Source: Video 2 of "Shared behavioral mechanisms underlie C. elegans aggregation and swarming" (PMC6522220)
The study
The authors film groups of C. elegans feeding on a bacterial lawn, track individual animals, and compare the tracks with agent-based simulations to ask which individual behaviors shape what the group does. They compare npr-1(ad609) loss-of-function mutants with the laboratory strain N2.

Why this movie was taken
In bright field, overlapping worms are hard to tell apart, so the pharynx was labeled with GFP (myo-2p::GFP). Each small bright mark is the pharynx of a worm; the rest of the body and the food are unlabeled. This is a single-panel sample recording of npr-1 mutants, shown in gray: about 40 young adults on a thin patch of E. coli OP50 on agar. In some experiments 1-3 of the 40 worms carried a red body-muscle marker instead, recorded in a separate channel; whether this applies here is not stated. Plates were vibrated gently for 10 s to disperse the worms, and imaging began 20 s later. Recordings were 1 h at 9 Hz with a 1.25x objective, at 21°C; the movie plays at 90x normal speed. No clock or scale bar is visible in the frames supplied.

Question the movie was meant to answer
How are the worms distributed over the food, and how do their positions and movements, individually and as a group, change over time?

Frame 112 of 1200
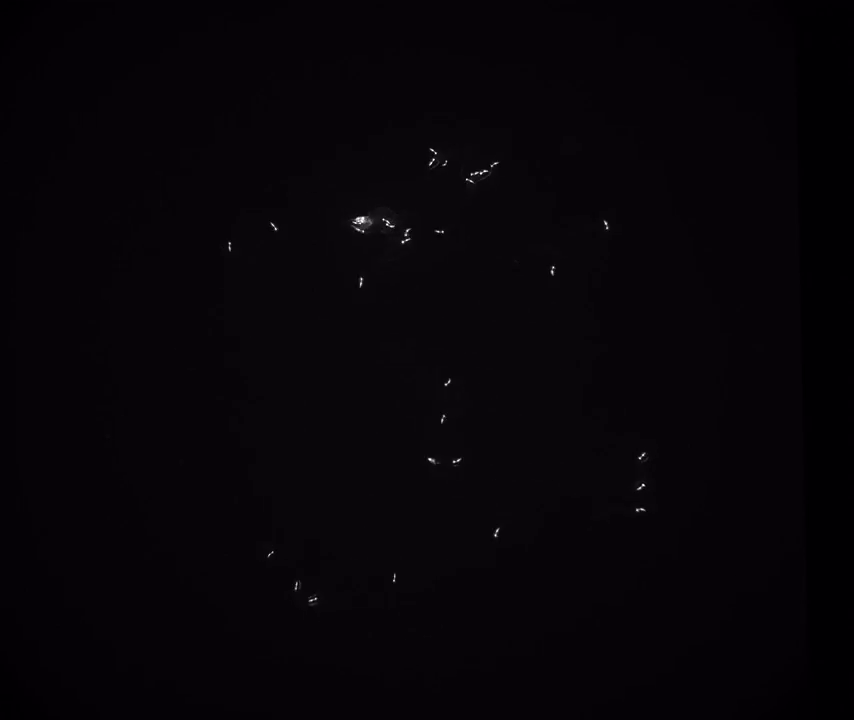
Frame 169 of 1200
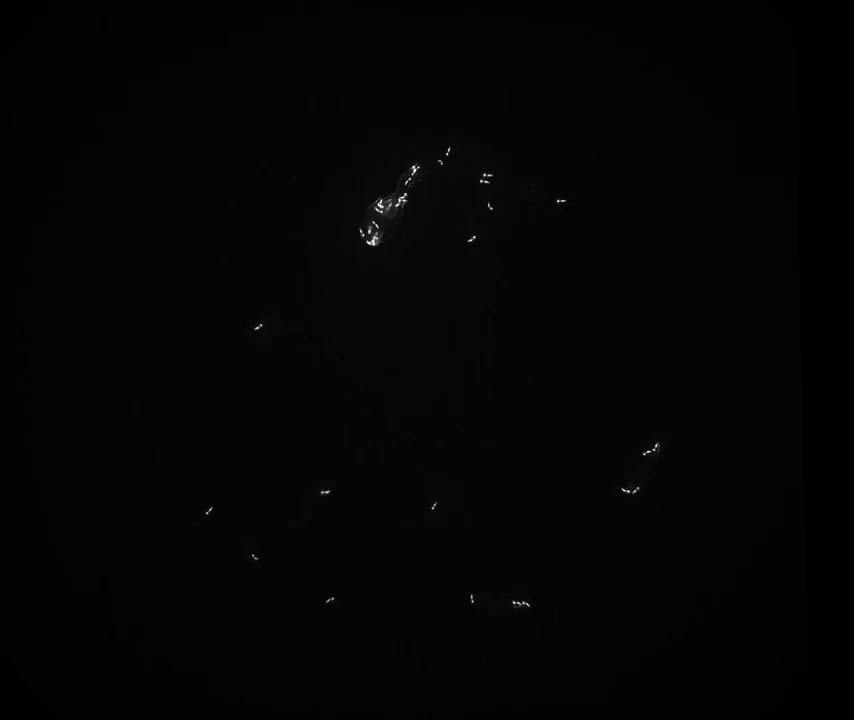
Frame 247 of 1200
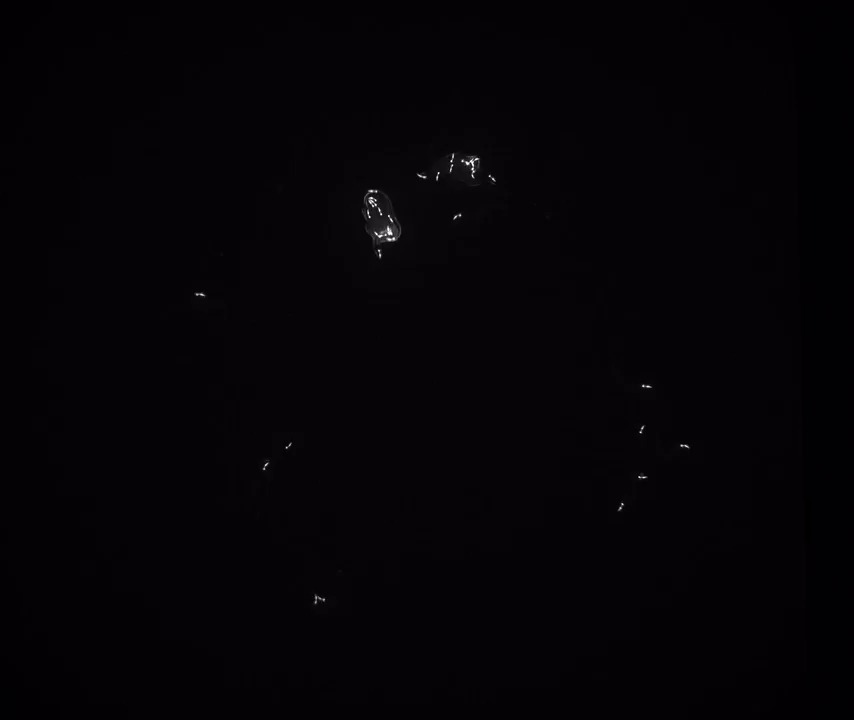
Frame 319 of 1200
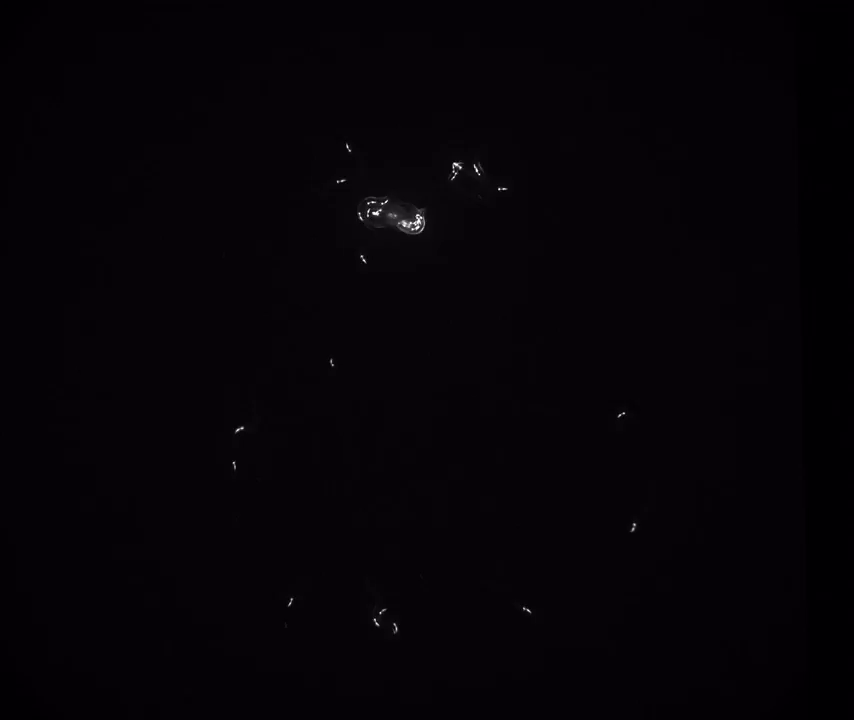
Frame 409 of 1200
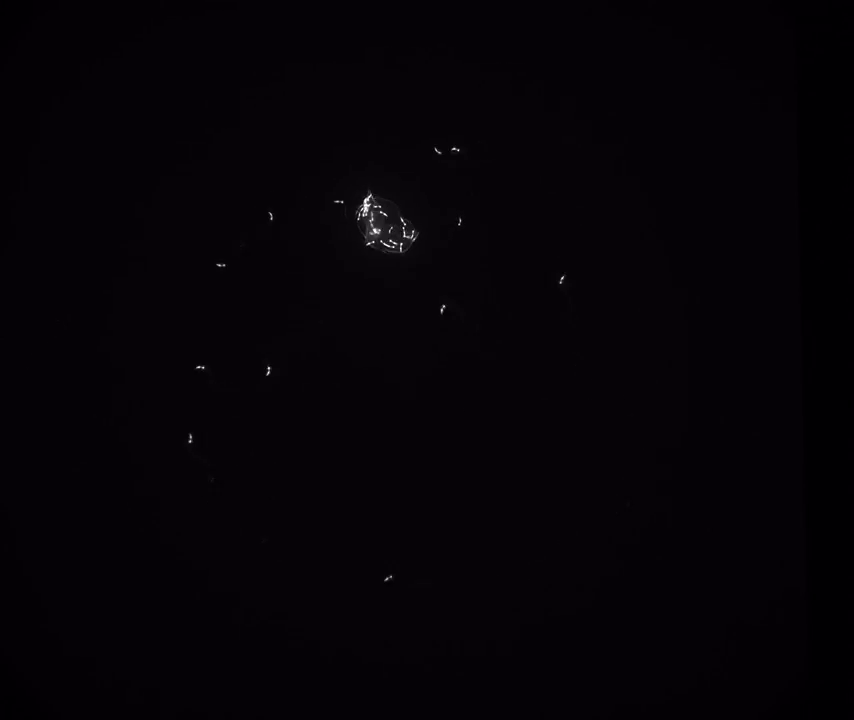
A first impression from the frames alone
The larger of two neighboring clusters persists and grows while the smaller dissolves, as in coarsening. Seen: two groups coexist from about frame 206. The second reaches about ten heads by frame 247, thins to about four by frame 319 and is gone as a group by about frame 377-409. Over the same stretch the main cluster broadens and worms outside fall from about 18 to 12. Inference: the simplest explanation is size-dependent retention, where a leaver from a big group meets more neighbors and turns back. That would make clusters compete for members through the roaming pool, like droplets coarsening. Direct hopping between the clusters, or simple chance in one pair of clusters, would look the same here. The single final cluster could then be an outcome of worm-number kinetics and not of a preferred site.

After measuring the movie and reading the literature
Smaller of two worm clusters melts away
In one recording, two neighbouring worm clusters formed on food and the smaller lost most of its members over a few minutes while the larger kept growing, but how the worms moved between them, and whether size was the cause, could not be tested.

Tests that matter most could not be run: exit rate per worm against cluster size, and repeats over recordings. What follows rests on one pair of clusters.

Worms lacking npr-1 gather into clusters on food. The claim was that the larger of two neighbouring clusters grows while the smaller dissolves, as droplets coarsen.

The observation holds in this pair. Both clusters appear by about frame 101-121, almost equal in size. The second reaches 10-11 heads, stays there until about frame 280, and falls to 4-5 by about 340. Over the whole span main goes from about 17 to 28 heads (frames 207-260 to 361-410). The decline is the same under five definitions of the main cluster. The two remain 81-92 pixels apart, so they do not fuse, and close views show the small group thinning into loose worms.

The interpretation is not settled. My first count seemed to show worms passing from the small group into the roaming pool, and then into main. That was wrong: the counting circle cut off the ends of the elongated main cluster. With a box around it, the distant pool stays flat during the decline while main gains. This fits either short direct trips or fast passage through the pool. A bridge of heads joined the clusters at frames 161-200, but was nearly absent during the decline. Counts of heads between the clusters showed no clear excess.

Nor does the outcome prove that larger clusters hold worms better. With equal exit rates, the collapse happens in 1.5-42.5% of simulated runs if roamers join in proportion to cluster head number, but in under 1% if they join by perimeter or evenly. So chance is possible under one rule and unlikely under others; the exit rates were assumed.

Repeats: 0 of 5 movies opened. The real ones are short or show fusing and splitting. In the simulated npr-1 movie a small group persists.

The source paper says a single aggregate usually forms, and plots the rise in clustered worms and density-dependent reversals and speed. Its figures on this experiment do not follow competing clusters. Ripening of C. elegans colonies off food, including a small colony that vanishes, is already in print (PMC8368178), as is coarsening on food by merging (PMC7202895).

Conclusion: a real event, and at most one new instance of a known behaviour; its cause is open.

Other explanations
Direct crossing between neighbours, or one stretched aggregate contracting: about 26%. For: main gains while the far pool stays flat during the decline. With the box, main and second changes lean opposite (r = -0.43 at 30 s, -0.22 at 60 s; with a 58 px circle -0.64 and -0.49). A chain of heads joined them in about half of frames 161-200. Against: linked in 0-10% of frames during the decline; no clear excess of heads on the side facing main (0.05 per frame against 0.02-0.14 in other sectors; low counts and fast worms make this weak).

Chance, with equal exit rates and joining proportional to size: about 22%. For: the 1.5-42.5% above. Against: needs fast turnover; other joining rules make it very rare.

Poorer site or local food loss under the second group: about 6%. For: the source says clusters disperse when food runs out; the group drifts. Against: it precedes the mean swarming onset of about 37 min, and main stays in place. Food is not visible.

Artefact for the loss itself: about 1%; total count constant and the loss survives five count definitions.

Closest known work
PMC8368178 (passages opened), nearest: C. elegans colonies fuse and undergo Ostwald ripening, large growing while small shrink by competing for worms in the dispersed phase; one example of a colony shrinking and vanishing. Same: a small cluster disappears without fusion while a large one lasts. Differs: colonies without bacteria, too far apart to touch; here npr-1 worms on food with clusters about one body length apart. Left as new: only one instance in this setting, with route and cause untested.

PMC7202895 (passages opened): coarsening of npr-1 clusters, promoted by bacterial depletion, by merging, in dense populations. Differs: merging, thousands of worms.

PMC6522220 (source, opened in passages): single aggregate as usual outcome.

PMC3119082 (not opened, search listing only): cockroach shelter choice; a lead only.

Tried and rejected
Withdrawn: the sequence 'small group to pool to main'. The pool rise (11.3 to 14.9) came from a 42 px circle clipping the elongated main cluster; with a box the far pool is flat. Also withdrawn: count correlations as evidence for exchange through roamers. Main-second r runs from -0.64 to -0.18 at 30 s and from -0.49 to +0.27 at 60 s depending on the definition, and counts summing to about 40 bias them.

Rejected: fusion (gap constant); bleaching or lost worms. Undercounting of overlapping heads remains: in the box count the total falls by about 2 during the decline, so the gain of main is a lower bound.

Inconclusive: sectors around the second group. Component areas of Videos 5-7: no steady coarsening, with stretched worms inflating early areas. Null models: outcome depends strongly on the joining rule and on assumed exit rates. No individual tracking.

